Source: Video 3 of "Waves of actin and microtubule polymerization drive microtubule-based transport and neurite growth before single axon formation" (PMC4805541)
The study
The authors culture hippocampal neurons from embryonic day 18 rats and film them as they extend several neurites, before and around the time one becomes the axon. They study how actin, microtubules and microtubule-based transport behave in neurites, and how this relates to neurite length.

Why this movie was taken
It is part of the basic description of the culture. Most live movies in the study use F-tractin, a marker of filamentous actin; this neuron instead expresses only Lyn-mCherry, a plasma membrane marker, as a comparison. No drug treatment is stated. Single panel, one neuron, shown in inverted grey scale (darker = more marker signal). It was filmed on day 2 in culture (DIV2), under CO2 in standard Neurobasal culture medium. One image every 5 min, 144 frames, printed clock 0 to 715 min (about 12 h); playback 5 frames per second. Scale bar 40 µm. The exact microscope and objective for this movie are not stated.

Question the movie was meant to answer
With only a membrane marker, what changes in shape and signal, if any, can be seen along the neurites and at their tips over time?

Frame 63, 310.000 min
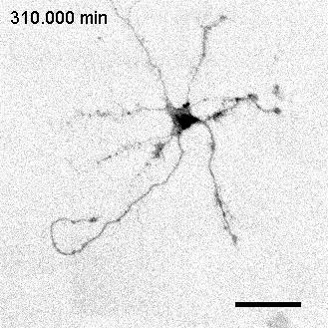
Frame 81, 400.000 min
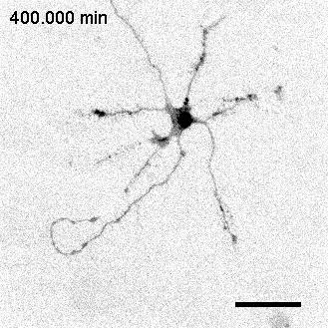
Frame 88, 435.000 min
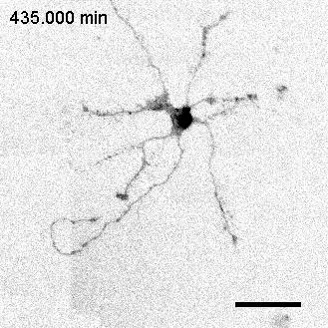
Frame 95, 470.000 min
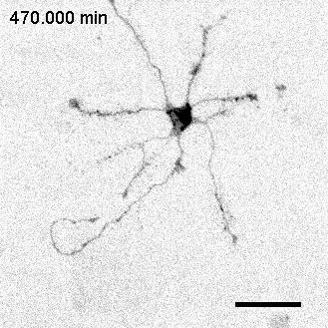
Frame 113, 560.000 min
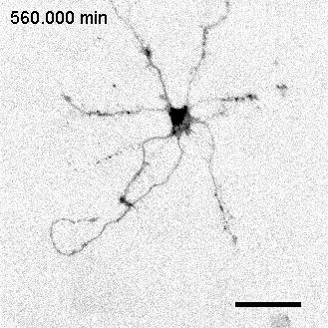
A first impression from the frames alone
A wave appears to zip two neurite roots together and moves the fork outward. Seen: at 325-385 min the faint neurite runs as its own diagonal shaft from the soma. A wave at 400-405 min straddles its root and the neighbouring sideways neurite. At 425 min the faint neurite leaves a common trunk through a sharp kink further from the soma, and this layout is still recognisable at 550-690 min. Inference: the wave's lamella may adhere to both shafts and merge their roots, or drag one along the other. That would let waves change arbor topology as well as tip length. Optical overlap without fusion is possible.

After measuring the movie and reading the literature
A travelling wave shifts a neurite fork outward
In one young rat neuron, after a travelling ruffle of membrane spread across two thin processes near the cell body, one of them was seen branching off the other about 18 micrometres further out for hours; this lasting shift was seen once, and the cause is untested.

What could not be tested comes first: whether the trunk is one process or two, and whether the wave caused the shift. Generality was looked for and not found.

Young hippocampal neurons send growth-cone-like waves from the soma along their neurites. In this membrane-marker movie the first reader saw one wave appear to join two neurite roots and move their fork outward.

The change is real in this one neurite pair. In frames 66-80 the faint neurite runs diagonally from the hillock, beside the sideways neurite. At 81-83 a wave covers both; at 84 it is on the sideways neurite and the proximal diagonal is no longer distinct; at 85 it turns down a new link to the unmoved distal half. The fitted fork goes from 0-2.5 µm to 18-20.6 µm and, apart from wave frames, stays to frame 128, about 3.5 hours. Close to the soma, diagonal signal falls from 111±9 to 35±7, its level before an earlier wave filled it (41±2). Further out, at r=30 px, it stays at 129±9 against 63±5 earlier, so some signal remains on the old route. Drift is too small to explain the shift.

Of four waves followed in this pair, one made the lasting shift. A wave at 60-68 kept to its own root and left the fork at the hillock. Two later ones took the new trunk; after the last, images put the fork nearer the soma at 132-134, though the fit agrees only at 133.

My best account is that the spanning wave re-laid one shaft along the other. Adhering shafts and a shared trunk look alike at this resolution. A new link with loss of the old shaft within 5 min is the main rival.

Elsewhere the evidence goes against a rule. In Video 9 one spanning wave left both roots visible; in Video 2 a lamella did so twice; the right-hand pair here was bridged at least three times and came apart. By eye, about one spanning or bridging event in seven gave a lasting shift, and none of four other movies, two closely examined, gave a full repeat.

In the passages and three figures I opened, the source paper reports no fork shift. The nearest opened paper describes axon shaft zippering without waves. Flynn 2009, on waves and branching, could not be opened. This is one clear event and a new case of a known kind; faster imaging with a photoactivatable dye would test it.

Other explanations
Probabilities are shared with the 60% above.
1. New link grown from the sideways neurite to the old distal segment, with the old proximal shaft thinning or retracting: 25%. For: wave body is on the sideways neurite at frame 84, link appears within one 5 min interval; residue stays on the old route. Against: no retraction bulb seen, but 5 min could hide one.
2. Brightness change revealing a second route that already existed: 10%. For: thin neurites here fade between waves, and residue remains. Against: no vertical link at x about 143 in means of frames 40-57 and 66-80.
3. Optical overlap or focus alone: 5%. Against: the in-plane path changes by many µm and persists while neighbours stay fixed.
Fork already outward beforehand: excluded by frames 66-80.
Within the 60%, two adhering shafts (true zippering) versus one shared trunk cannot be separated: width 1.5-1.9 µm before and after, 2.2 µm at 132-135, all near the resolution. Later waves turning at the fork fit both.

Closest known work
Nearest opened: PMC5478281 (passages). Same: a Y junction of shafts moves both ways by adhesion and tension, and it discusses fast branch point shifts when tension balance breaks (citing Bray 1979, Condron and Zinn 1997). Differs: separate axons from olfactory explants, no actin wave, not sister neurites at one soma. Left as new: a single case in which the shift coincides with a travelling wave spanning two neurites of one cell.
PMC5741660 (opened, passages): the growth cone retracts 15-20 µm to meet a wave, so waves are linked to pull; no joining found.
PMC13538037 (opened, passages): induced somatic wave made neighbouring neurites retract; concerns length, not forks.
PMC5372798 (opened, passages): waves from the soma shared among neurites; no merging found.
PMC2845293, Flynn 2009 (not openable; title only): growth cone-like waves promote neurite branching. Possibly nearer than any of the above; unchecked, so priority cannot be claimed.
PMC6168249 (search abstract only): actin blobs stall where dendrite branches form.
PMC4805541, source (opened, passages): not mentioned.

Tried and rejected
Trunk width as one-versus-two test: uninformative. Conservation of summed shaft signal: swamped by wave-linked brightness (r=16: 186 before, 147 after; r=20: 205, 203). Wave partition past the fork: sideways box 8.4 at frame 84, 5.6 at 109, 2.5 and 3.8 at 131-132, rest 0.7±0.65; includes the wave body and filopodia, so no proof of a shared lumen. A frame-by-frame fork track during waves failed, as the wave body drives the fit. A permanent shift was not supported because of the brief inward shift at 132-134. A general rule that spanning waves join roots was rejected. Searches for merging of a neuron's own neurites found nothing relevant.

